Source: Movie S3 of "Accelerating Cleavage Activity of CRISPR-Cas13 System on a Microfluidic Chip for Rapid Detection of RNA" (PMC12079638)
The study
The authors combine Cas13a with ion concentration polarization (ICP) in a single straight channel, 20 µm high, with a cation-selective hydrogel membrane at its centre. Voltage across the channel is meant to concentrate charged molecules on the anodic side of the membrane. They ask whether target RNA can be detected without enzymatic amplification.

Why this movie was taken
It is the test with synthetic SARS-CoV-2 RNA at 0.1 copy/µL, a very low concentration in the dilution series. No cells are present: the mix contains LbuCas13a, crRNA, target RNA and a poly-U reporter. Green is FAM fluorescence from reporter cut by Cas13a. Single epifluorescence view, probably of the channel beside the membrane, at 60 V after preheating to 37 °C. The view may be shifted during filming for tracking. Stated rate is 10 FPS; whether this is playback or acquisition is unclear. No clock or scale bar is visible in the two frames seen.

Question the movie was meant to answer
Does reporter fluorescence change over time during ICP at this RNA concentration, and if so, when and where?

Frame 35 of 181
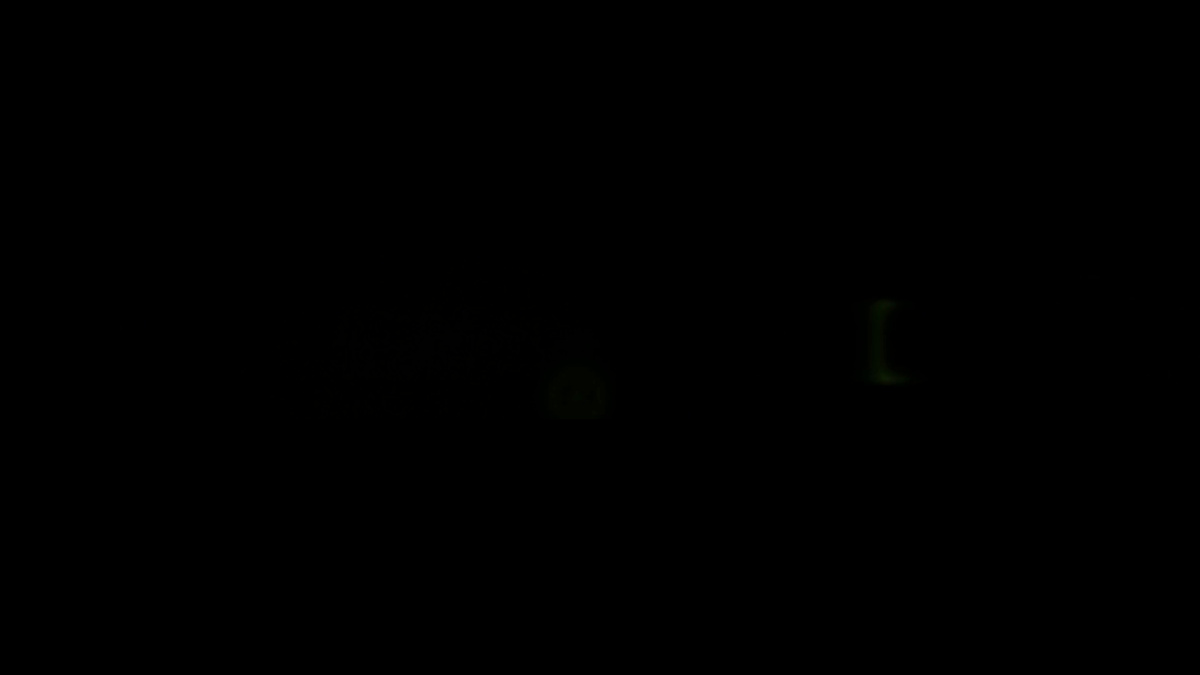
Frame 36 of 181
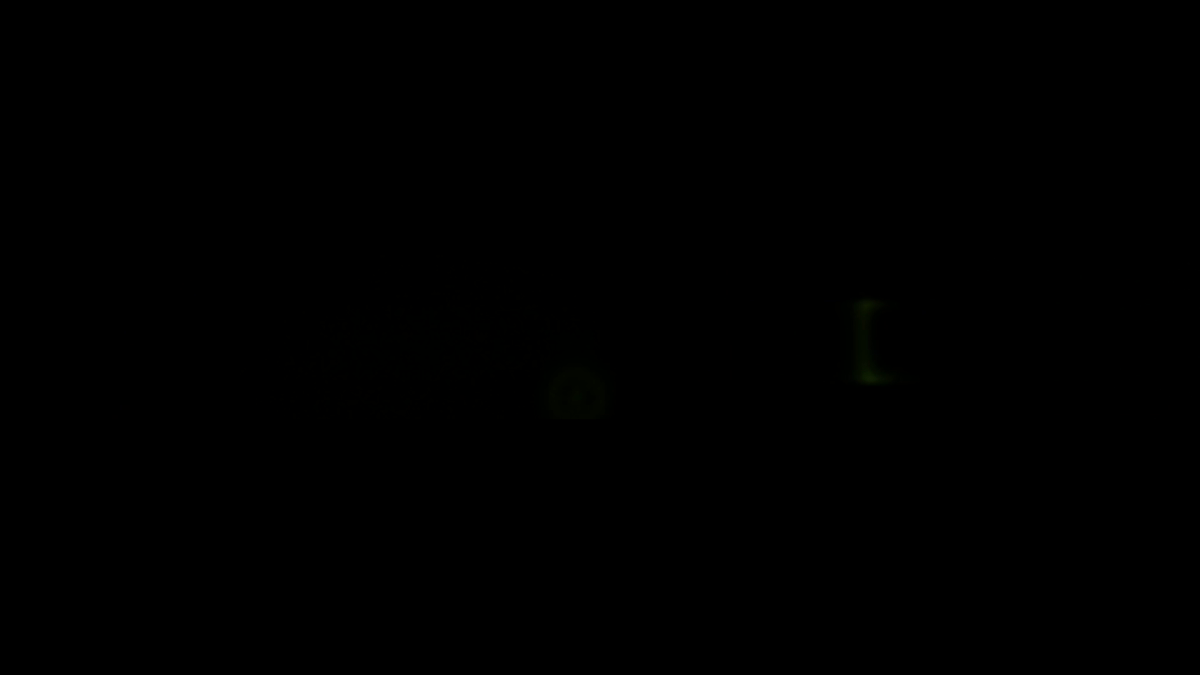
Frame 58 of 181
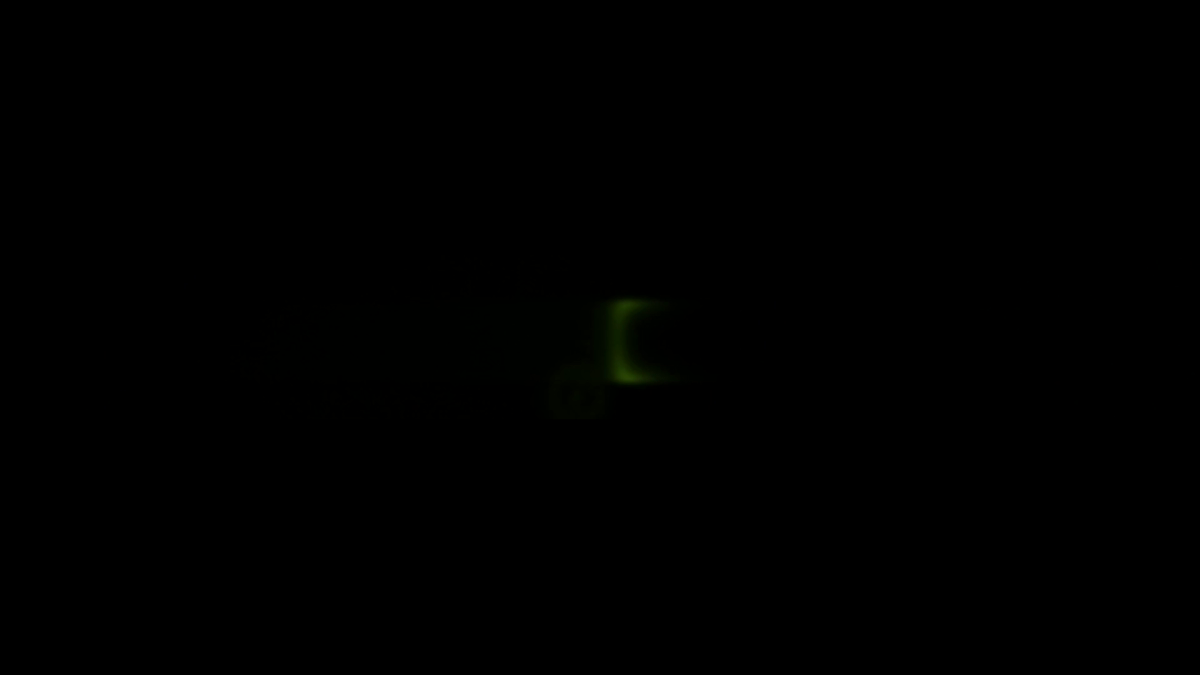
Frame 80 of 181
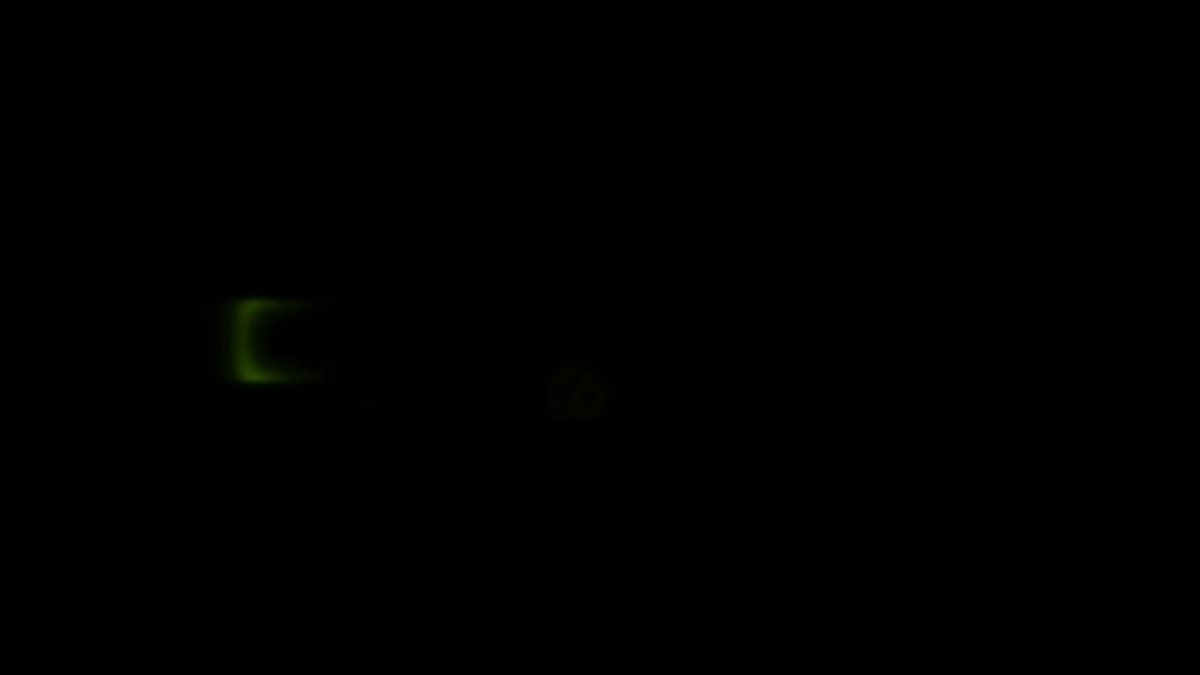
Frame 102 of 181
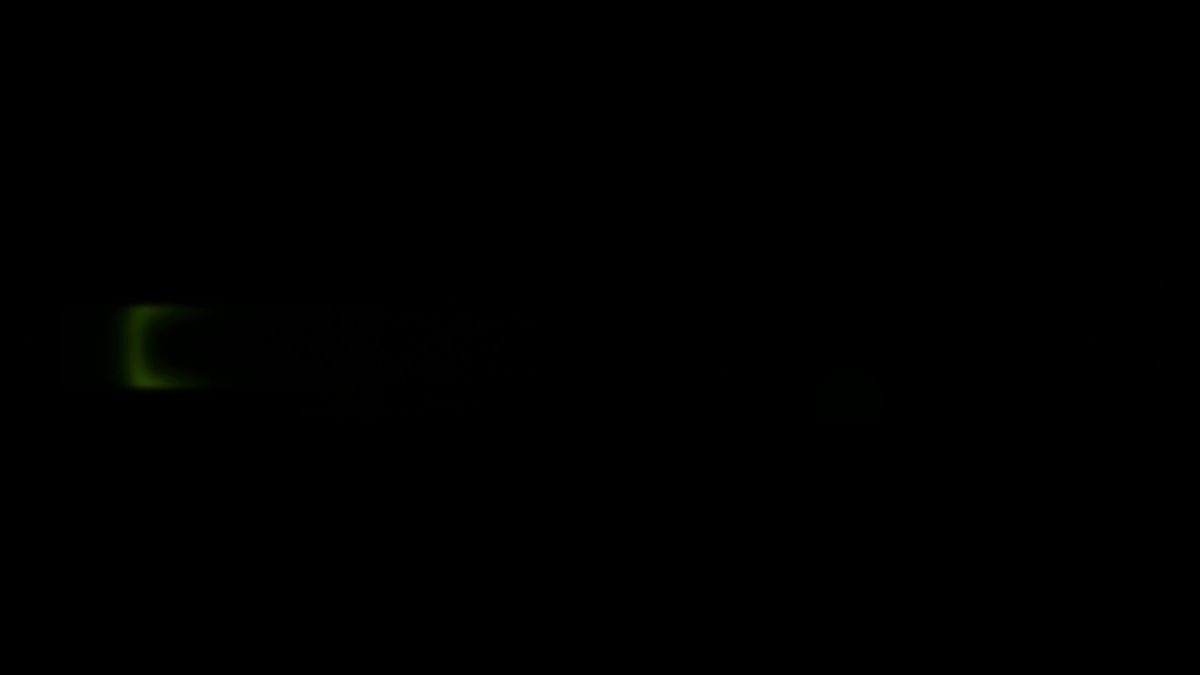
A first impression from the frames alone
The volume swept by the plug seems far too small to contain a target at 0.1 copy/µL. Seen, partly inferred from tracking: the plug travels very roughly 20–25 channel widths (W) in total. With the stated 20 µm height, the swept volume is about 20–25 × W² × 20 µm. Channel width is not given. For an assumed 100 µm it is about 5 nL, or about 0.0005 expected targets; for an assumed 1 mm it is about 0.5 µL, or about 0.05 targets. Bulk flow toward the plug adds volume, but would have to exceed this many-fold to deliver one target. Inference: the strong signal is more easily explained by target-independent stacking or background cleavage, by a higher actual RNA concentration, or by a very lucky event.

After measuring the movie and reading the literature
Bright RNA-test signal with almost certainly no target
At the lowest dose filmed, the liquid the chip can process should hold about one target RNA molecule per several hundred to a few thousand runs, so the bright plug in this one film is most likely not caused by a viral RNA molecule, although what does cause it was not tested.

The cause of the light was not tested: there is no no-target or no-Cas13 film and no measured flow. What can be checked is whether target RNA could be the cause. In the one film at 0.1 copy/µL it very probably is not.

The channel is 200 µm wide and 20 µm high. Tracking, corrected for the pan with a mark beside the channel, gives a plug path of about 4.6 mm or 23 widths, with frames 117-148 interpolated. The swept volume is 18 nL. Target was diluted fivefold on mixing, so that volume should hold 0.0004 copies; a generous estimate of flow raises it to 0.0025, and the whole 10 µL reaction holds 0.2. Yet the triplicate mean at this dose exceeds the noise line.

A lucky molecule would not help. One Cas13a making 1,000 cuts per second frees 60,000 dyes in a minute, against six billion reporters in the half-channel. Santiago's review says intact reporters glow at about a tenth of cleaved ones and about 0.1% must be cut to be seen.

Movie S2, at 1 copy/µL, also brightens late (1 of 2 other movies). Maximum intensity does not follow dose from 0.1 to 100,000 copies/µL, and the level resembles 100 pM miRNA, an input 600 million times greater, if settings match. The no-target stills show a similar but dimmer plug.

The best explanation, inferred, is stacked residual or non-specifically cut reporter, with chip or batch differences (about 80%). Results against it: all 7 of 7 synthetic doses rise above the control late, 7 of 7 velocities and 4 of 7 maxima exceed noise, 7 of 7 patient means exceed the healthy noise line, and the no-target mean stays low. Random chip variation alone predicts no such one-sidedness, so a systematic sample difference, such as an RNase, stray RNA or more target than stated, remains open. The idea that the plug's change from C to bar triggers brightening failed: timing matched in S3 but not S2.

The authors call long-RNA detection statistically unreliable and suggest crowding, but do not count molecules, while the movie legend claims detection. All SARS-CoV-2 figures, S8-S13, were opened. Santiago's warning is the nearest known work; only its application to this chip is new. This is an assay caution, not new biology. Interleaved no-target runs and a measured RNA titre would decide.

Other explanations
1) Actual RNA dose far above that stated (dilution error or carry-over): about 12%. For: the one-sided 7 of 7 excess over control. Against: even the 10^5 copies/µL input gives only about 530 copies in the half-channel (scaled) and is no brighter.
2) Lucky single target: under 0.5%. For: chance cannot forbid it in one film. Against: Poisson 0.0025 or less, the high triplicate mean, and turnover about 100-fold too small.
3) Unrecognised way of gathering or amplifying targets: about 3%. For: positives exceed controls. Against: 0.2 copies exist in the whole reaction.
4) Authors' crowding idea as cause of this signal: about 1-2%. Against: it could lower signal at high dose; it cannot create signal where no molecule is expected.
5) Camera or display artefact as cause of the brightening: under 2%. Against: the rise begins well below clipping and the paper's A.U. plots show it.
RNase or stray activating RNA is counted inside the main class; the listed RNase inhibitor speaks against it.

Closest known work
Nearest: PMC10392624 (Santiago 2022; opened by search terms). Same: CRISPR sensitivity claims tested against turnover and background, with intact-reporter glow, about 0.1% cleavage threshold and limits of order pM. Left as new: only its application, with a copy-number budget, to this ICP chip and dose.
PMC8055673 (SATORI; opened by search terms): single-target Cas13a detection in about 3 fL chambers; this plug is about 250 pL, some 80,000 times larger.
PMC7703567 (ITP-CRISPR; opened by search terms): field focusing into about 100 pL with no-template controls setting the threshold, but after LAMP amplification.
PMC9132978 (opn-SATORI; abstract only): 3.9 copies/µL using magnetic beads and digital counting.
PMC13527167 (LUCas; abstract only): background cleavage and contaminating nucleases limit Cas13a assays.
No published comment on this paper's copy budget came up in the searches.

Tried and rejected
Rescue by bulk flow: about 0.1 µL more, still 0.0025 targets. Rescue by reading 0.1/µL as final: 0.013. Rescue by one lucky target: too little turnover. Shape change as the trigger of brightening: 1 of 2 movies, rejected. Random chip variation alone: weakened by 7 of 7 doses above control. The brightness dip near frame 90 in S3 lies near the left image edge, but S2 also dips in frames 68-82 at x 214-376, away from the edge, so vignetting alone may not explain dips; unresolved. Tracking across the pan failed after frame 117. Cross-movie pixel brightness not used as proof. A recollection that the commercial RNA is supplied as shorter fragments was not confirmed and is not used.

